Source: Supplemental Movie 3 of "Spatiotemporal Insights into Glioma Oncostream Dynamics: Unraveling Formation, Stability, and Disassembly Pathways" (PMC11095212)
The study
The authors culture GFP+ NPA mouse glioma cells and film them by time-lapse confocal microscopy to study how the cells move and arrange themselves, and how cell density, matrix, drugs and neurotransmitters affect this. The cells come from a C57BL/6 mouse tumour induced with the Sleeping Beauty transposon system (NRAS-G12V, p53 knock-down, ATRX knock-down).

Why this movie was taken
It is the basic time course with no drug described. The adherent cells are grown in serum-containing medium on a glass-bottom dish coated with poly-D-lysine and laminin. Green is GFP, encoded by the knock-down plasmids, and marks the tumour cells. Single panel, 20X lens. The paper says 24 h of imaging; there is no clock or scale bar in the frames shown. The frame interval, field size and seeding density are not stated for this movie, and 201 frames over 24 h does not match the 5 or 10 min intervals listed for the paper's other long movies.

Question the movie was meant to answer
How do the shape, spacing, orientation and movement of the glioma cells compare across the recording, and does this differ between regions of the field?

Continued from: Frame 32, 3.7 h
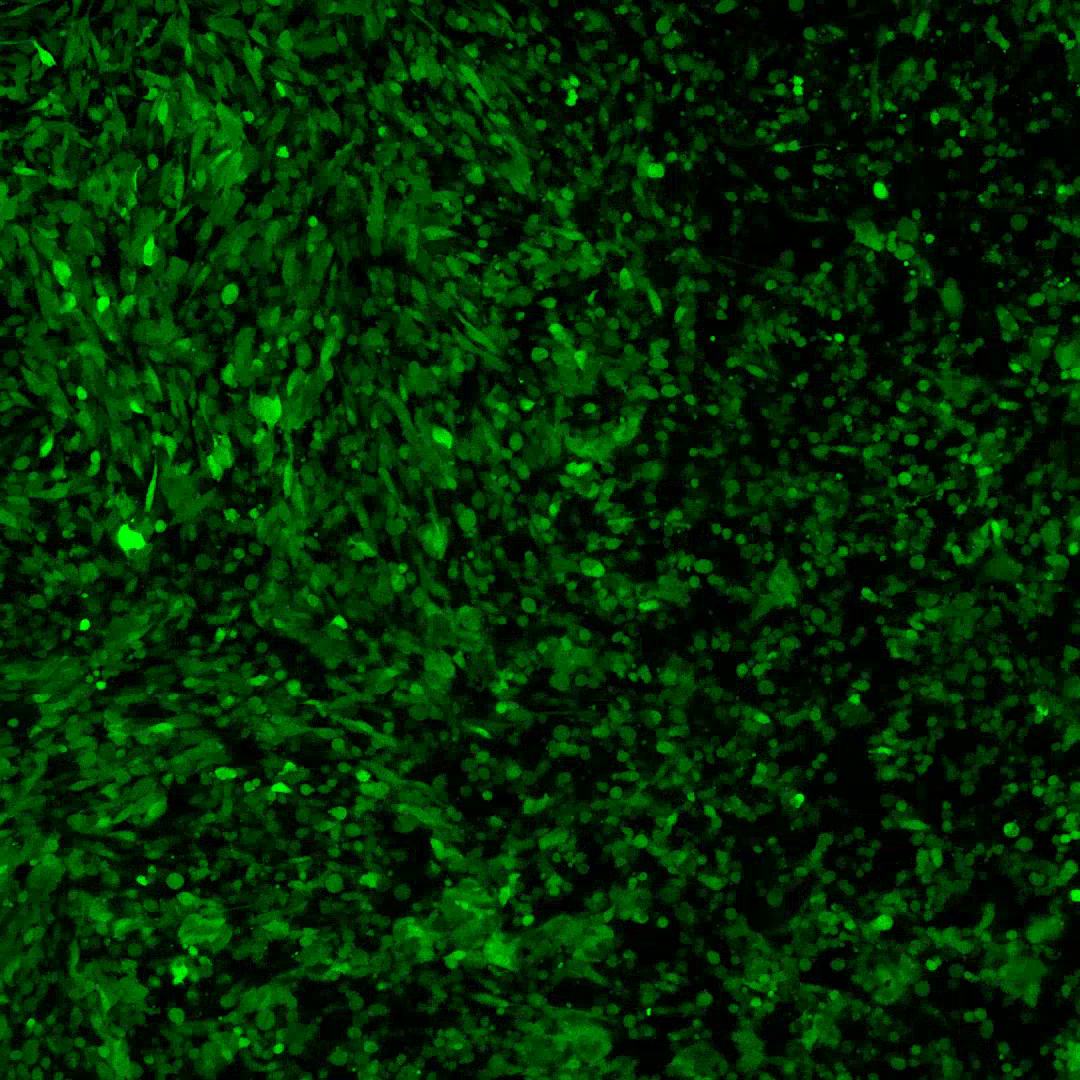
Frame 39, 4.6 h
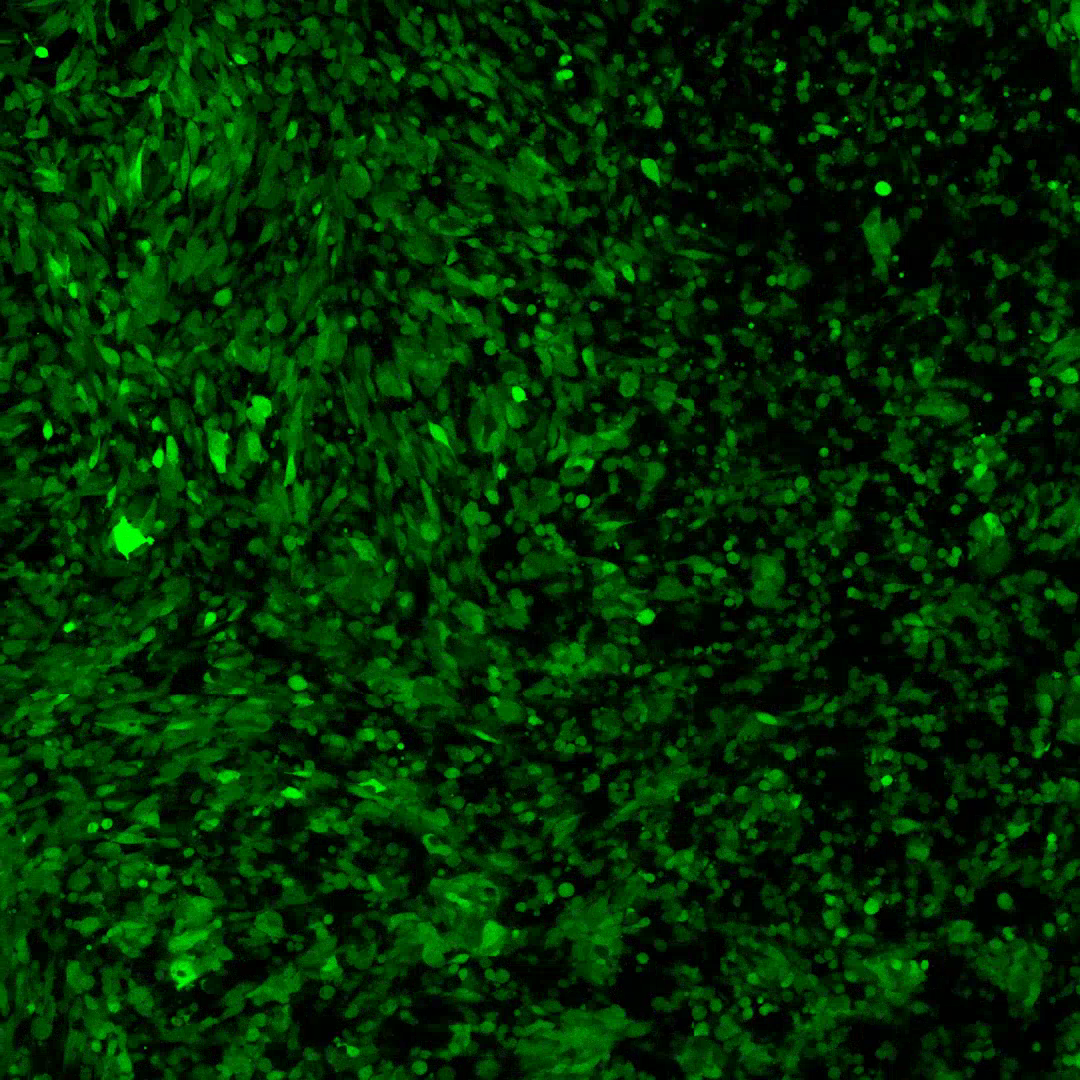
The dense-side glioma cells hold their steep and shallow axes while individuals change shape within them. In the steep region, a broad, fan-shaped cell narrows over half an hour into a spindle along the local axis, which fits crowded neighbours confining where it can protrude. Another cell does the reverse: a bright teardrop below it rounds up, then looks smaller and dimmer. The migrating cell at the far upper edge also loses its process and ends as a sphere, so its advance was probably one bout. Mitotic rounding or weaker adhesion could explain both; neither visibly divides.

The slender cell above the brightest giant loses its upward process while its body shifts up, consistent with a leading process pulling it along, although several compact bodies now crowd that spot. The giant regrows its spikes in place, so its spreading repeats without net travel.

On the sparse side, the ragged patch lengthens vertically, but most cells stay round. Cells on the dense side shift along their axis in both directions, and no one-way flow is evident.

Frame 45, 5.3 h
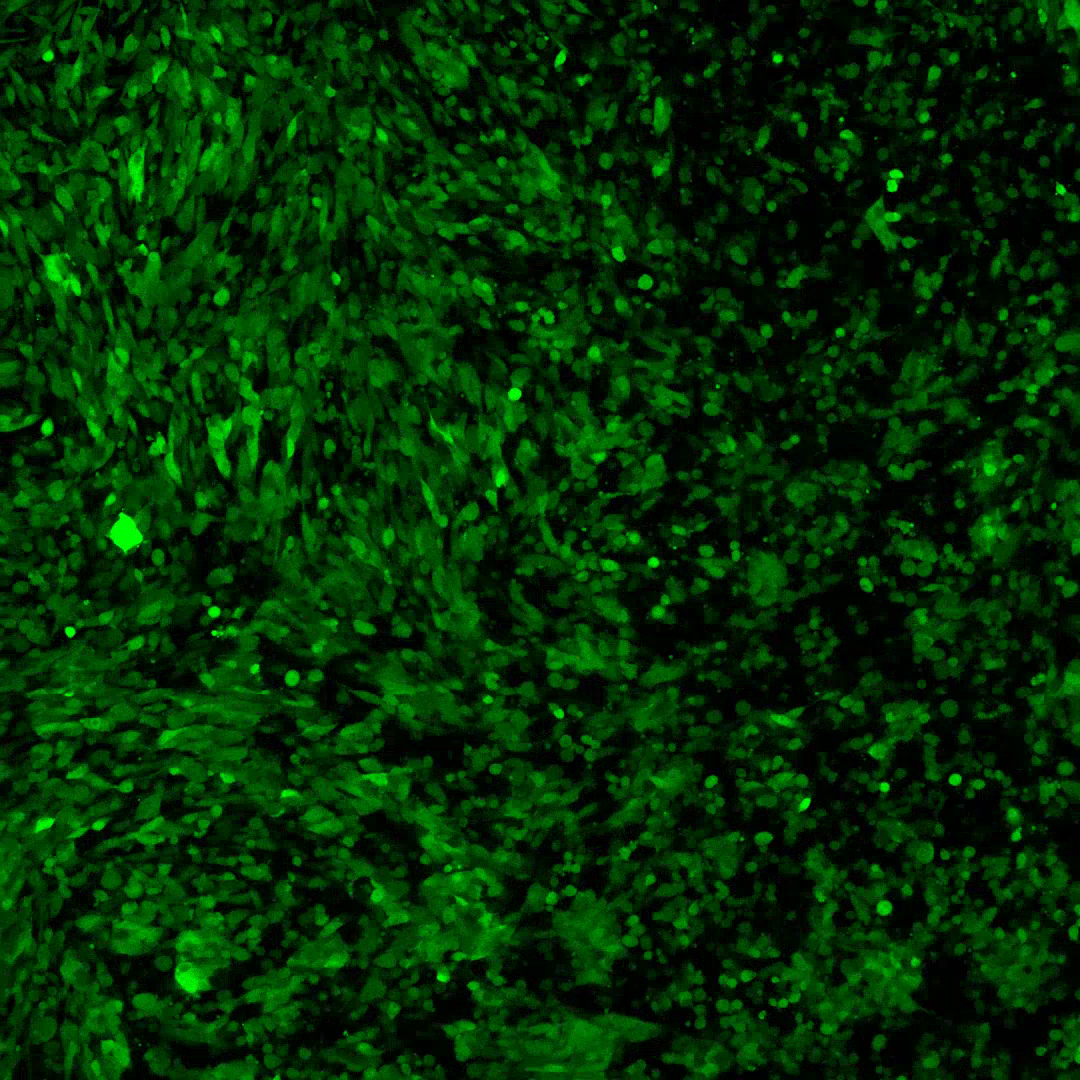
The glioma cells divide as well as move while the dense side keeps its shared axes. In the upper sparse region, one large, bright cell that had stayed spherical for nearly an hour is replaced, between consecutive frames near 4.7 h, by two equal bodies that stay in contact to 5.3 h. This is the clearest cytokinesis so far and shows that prolonged rounding here can be mitosis. A smaller round cell at the lower edge of the dense side splits in the same way shortly afterwards.

Death may be running alongside. Above the shallow band, beside a bright sphere that itself stays intact, a small bright body breaks into a cluster of fragments by 4.9 h, possibly apoptosis.

In the dense middle, a bright angular cell rounds up in place, with no split yet. Two nearby cells do the opposite: a plump teardrop slims into a spindle, and a compact cell draws out a long process along the steep axis with little net travel, as if their neighbours guide where they stretch. The brightest giant pulls in its spikes again without moving. On the sparse side, the ragged patch becomes star-shaped, while a stretched cell shifts sideways and extends a fine process ahead, so cells can also polarise without tight crowding. No one-way flow is evident.

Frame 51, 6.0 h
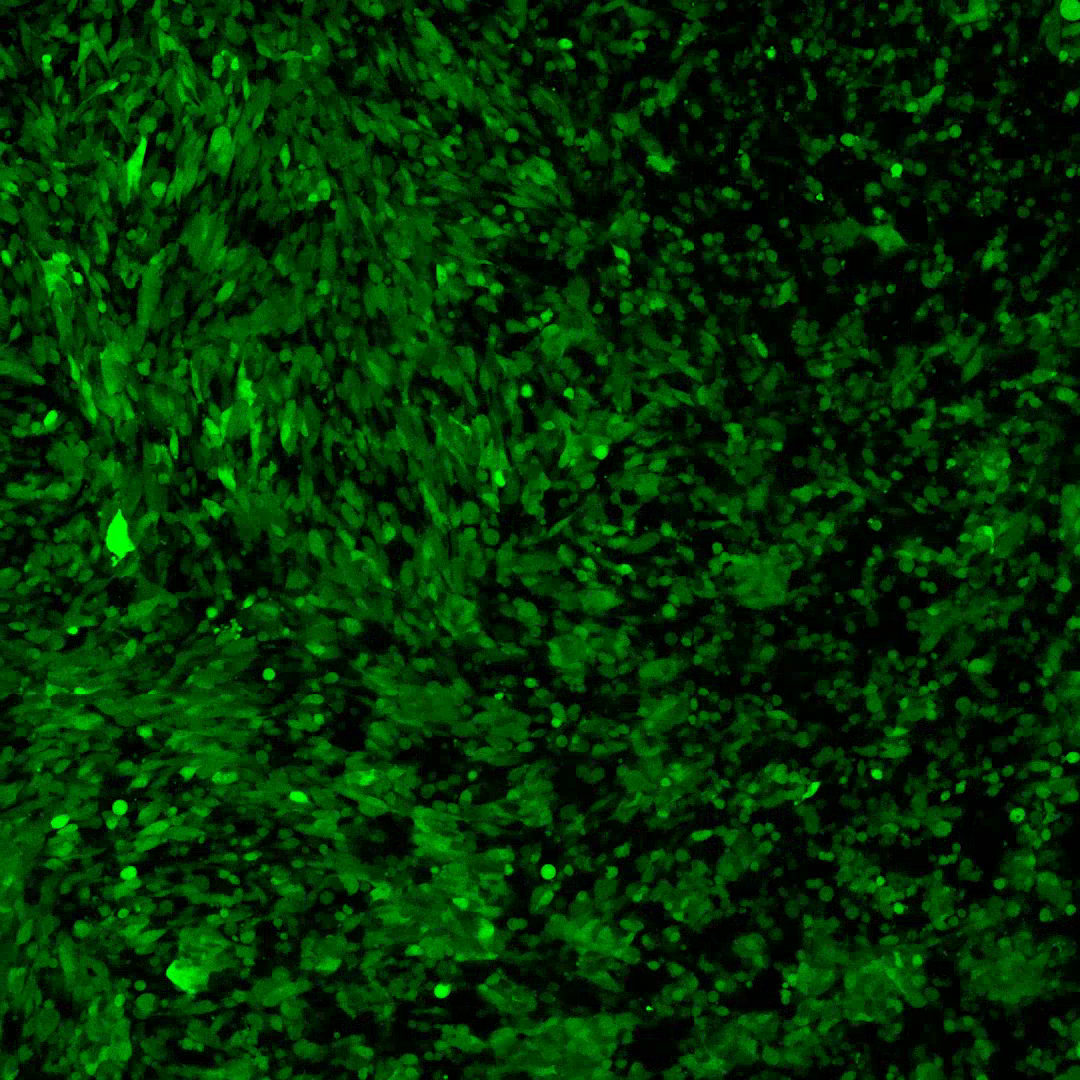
The glioma cells keep their regional alignment, and the brightest giant now conforms to it. The giant stays nearly in place but narrows from a diamond to a teardrop, pointing up the steep local axis. This fits neighbours steering where it extends, though earlier its spikes pointed several ways and soon retracted. Higher up, a bright cell slims into a tilted spindle, while a broad, branched cell in the dense middle shortens into a wedge slightly lower down, so remodelling still differs from cell to cell.

In the shallow lower band, several bright, rounded cells become visible, probably through mitotic rounding or weaker adhesion; none visibly divides. Above that band, the cluster of bright fragments grows, because a bright body beside it also breaks up by 6.0 h, while the sphere next to them stays whole. Fragmentation of neighbouring cells is possibly apoptosis, although nothing here reports cell death directly.

On the sparse side, the two daughters of the 4.7 h division round up fully and drift apart from about 5.6 h, and one then dims. Separating daughters that stay rounded are probably only weakly attached. The star-shaped cell there becomes more compact and draws out sideways. Dense-side cells move both ways along their axis, with no one-way flow.

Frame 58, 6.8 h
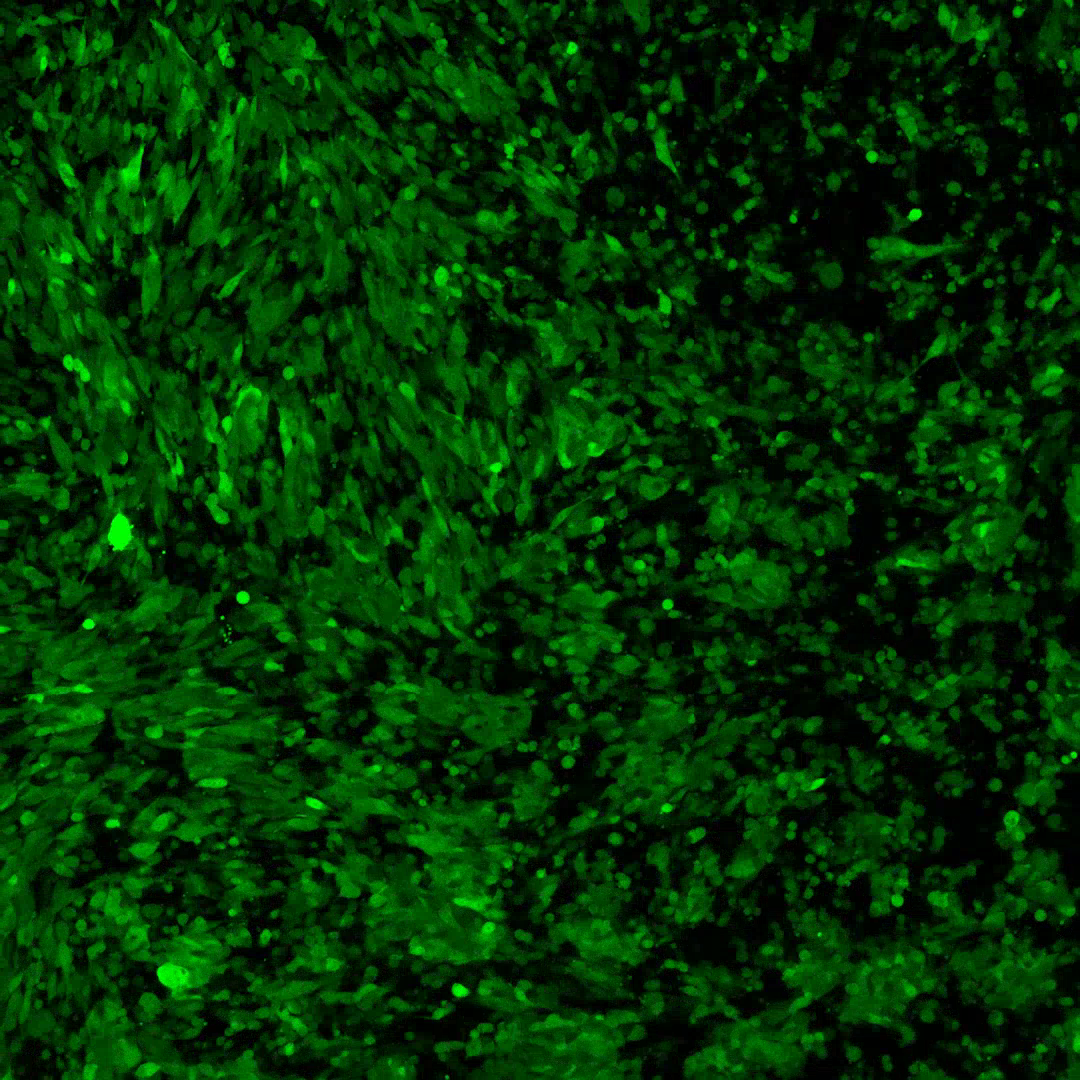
The sparse-side glioma cells now show the clearest polarisation of single cells. The former star-shaped cell has drawn its arms into one long sideways taper, and to its left a compact, irregular cell ends as a spindle with a fine downward process. Below the tapered cell, another has thin processes reaching different ways, as if probing the laminin. With bare space around them, these cells probably set their own axes rather than taking them from neighbours. Most others in this upper part stay round, but lower on the sparse side flat patches of spread cells are already growing between the round ones.

The dense side keeps its steep and shallow axes. A compact oval cell there stretches into a tilted spindle, while a bright spindle above it shortens and broadens. In the dense middle, a bright angular body becomes a large, pale cell with an arched upper rim, possibly a spreading edge. The brightest giant loses its upward point without moving, so its fit to the local axis was temporary.

The rounded cells in the shallow band lose their brightness by 6.5 h without a visible split, so respreading or leaving the section is as likely as mitosis. The small bright fragments above them spread into a string of dots, consistent with apoptosis. No one-way flow is evident.

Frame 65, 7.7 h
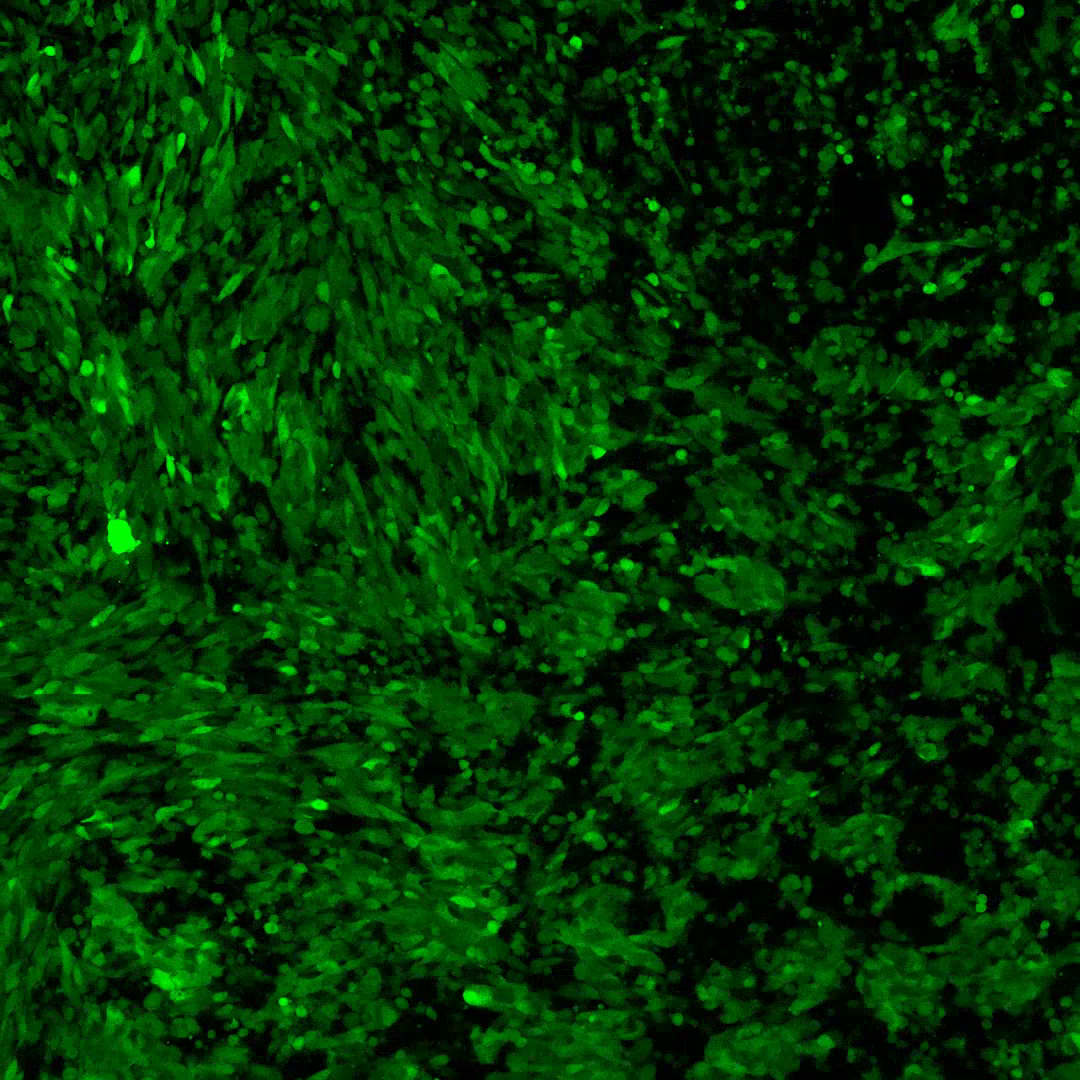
The dense-side glioma cells are packing into a clearer pattern: through the middle, slender spindles slant one way while those to their left slant the other, so two aligned groups meet in a chevron. Such junctions are common where domains of crowded elongated cells meet. The two tilts were already present weakly at the start, and alignment within each group has risen gradually, so the chevron is probably existing domains sharpening as their cells lengthen, rather than a new arrangement.

The arched "large cell" resolves into several narrow, bright bodies, so it was probably overlapping cells rather than one spreading cell. The brightest giant briefly regains its upward point, then ends blunt, still anchored. Near the lower edge, a smooth, round giant becomes irregular and dimmer, consistent with respreading. The suspected apoptotic dots are no longer visible.

In the upper sparse region, the tapered cell forks at its broad end but keeps its long opposite process, so it is probably gripping in several directions instead of travelling. Its neighbours mostly stay round, with bare gaps, but farther down flat patches enlarge and start to share a shallow slant. Dense-side cells slide both ways along their axes in about equal numbers, with no one-way flow.

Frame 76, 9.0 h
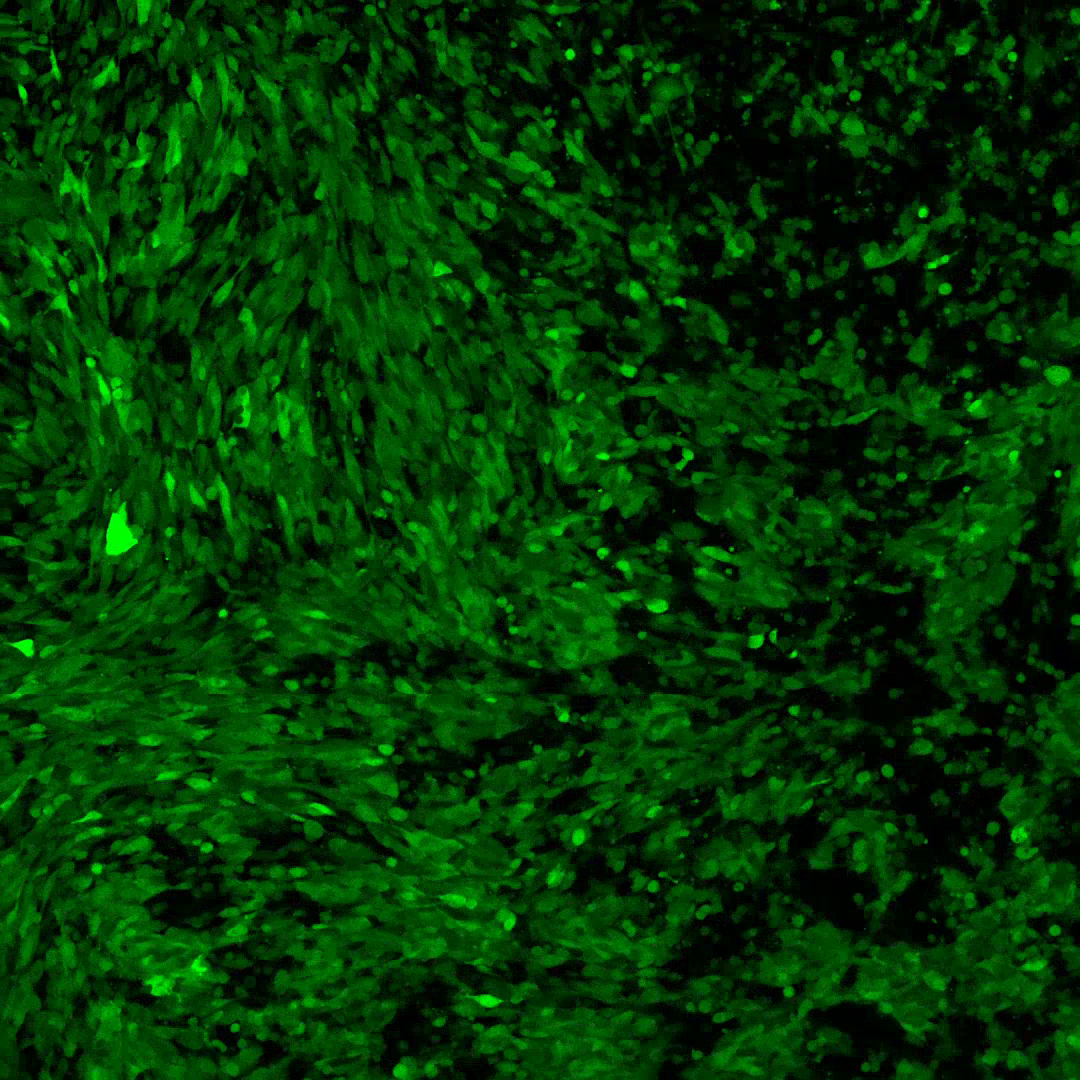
The sparser-side glioma cells are gathering into a more continuous layer, and alignment is probably spreading as cells touch. Below the bare area, the flat patches merge into a shallow-slanting band of elongated cells, including one slender spindle. The gain is steady: covered ground there rises from about 63% to 68% over the interval as part of a longer increase, which favours real spreading on laminin over a focus jump. Above the band many cells stay round or in small clumps and the ground stays bare, so the border between the two looks sharper.

The forked, tapered cell stays in place but thickens and bends into a long band, probably because a second cell lies over its far end. The bright sphere above it remains one body; it looks smaller and partly dim from about 8.8 h, perhaps because it is leaving the optical section, and it does not divide. A different round cell, at the border with the dense side, does split in two near 8.8 h.

On the dense side, the chevron persists, which strengthens the case for real packing. The brightest giant, still anchored, regrows its upward point by 8.4 h and keeps it. Cells there slide both ways along their axes, with no one-way flow.

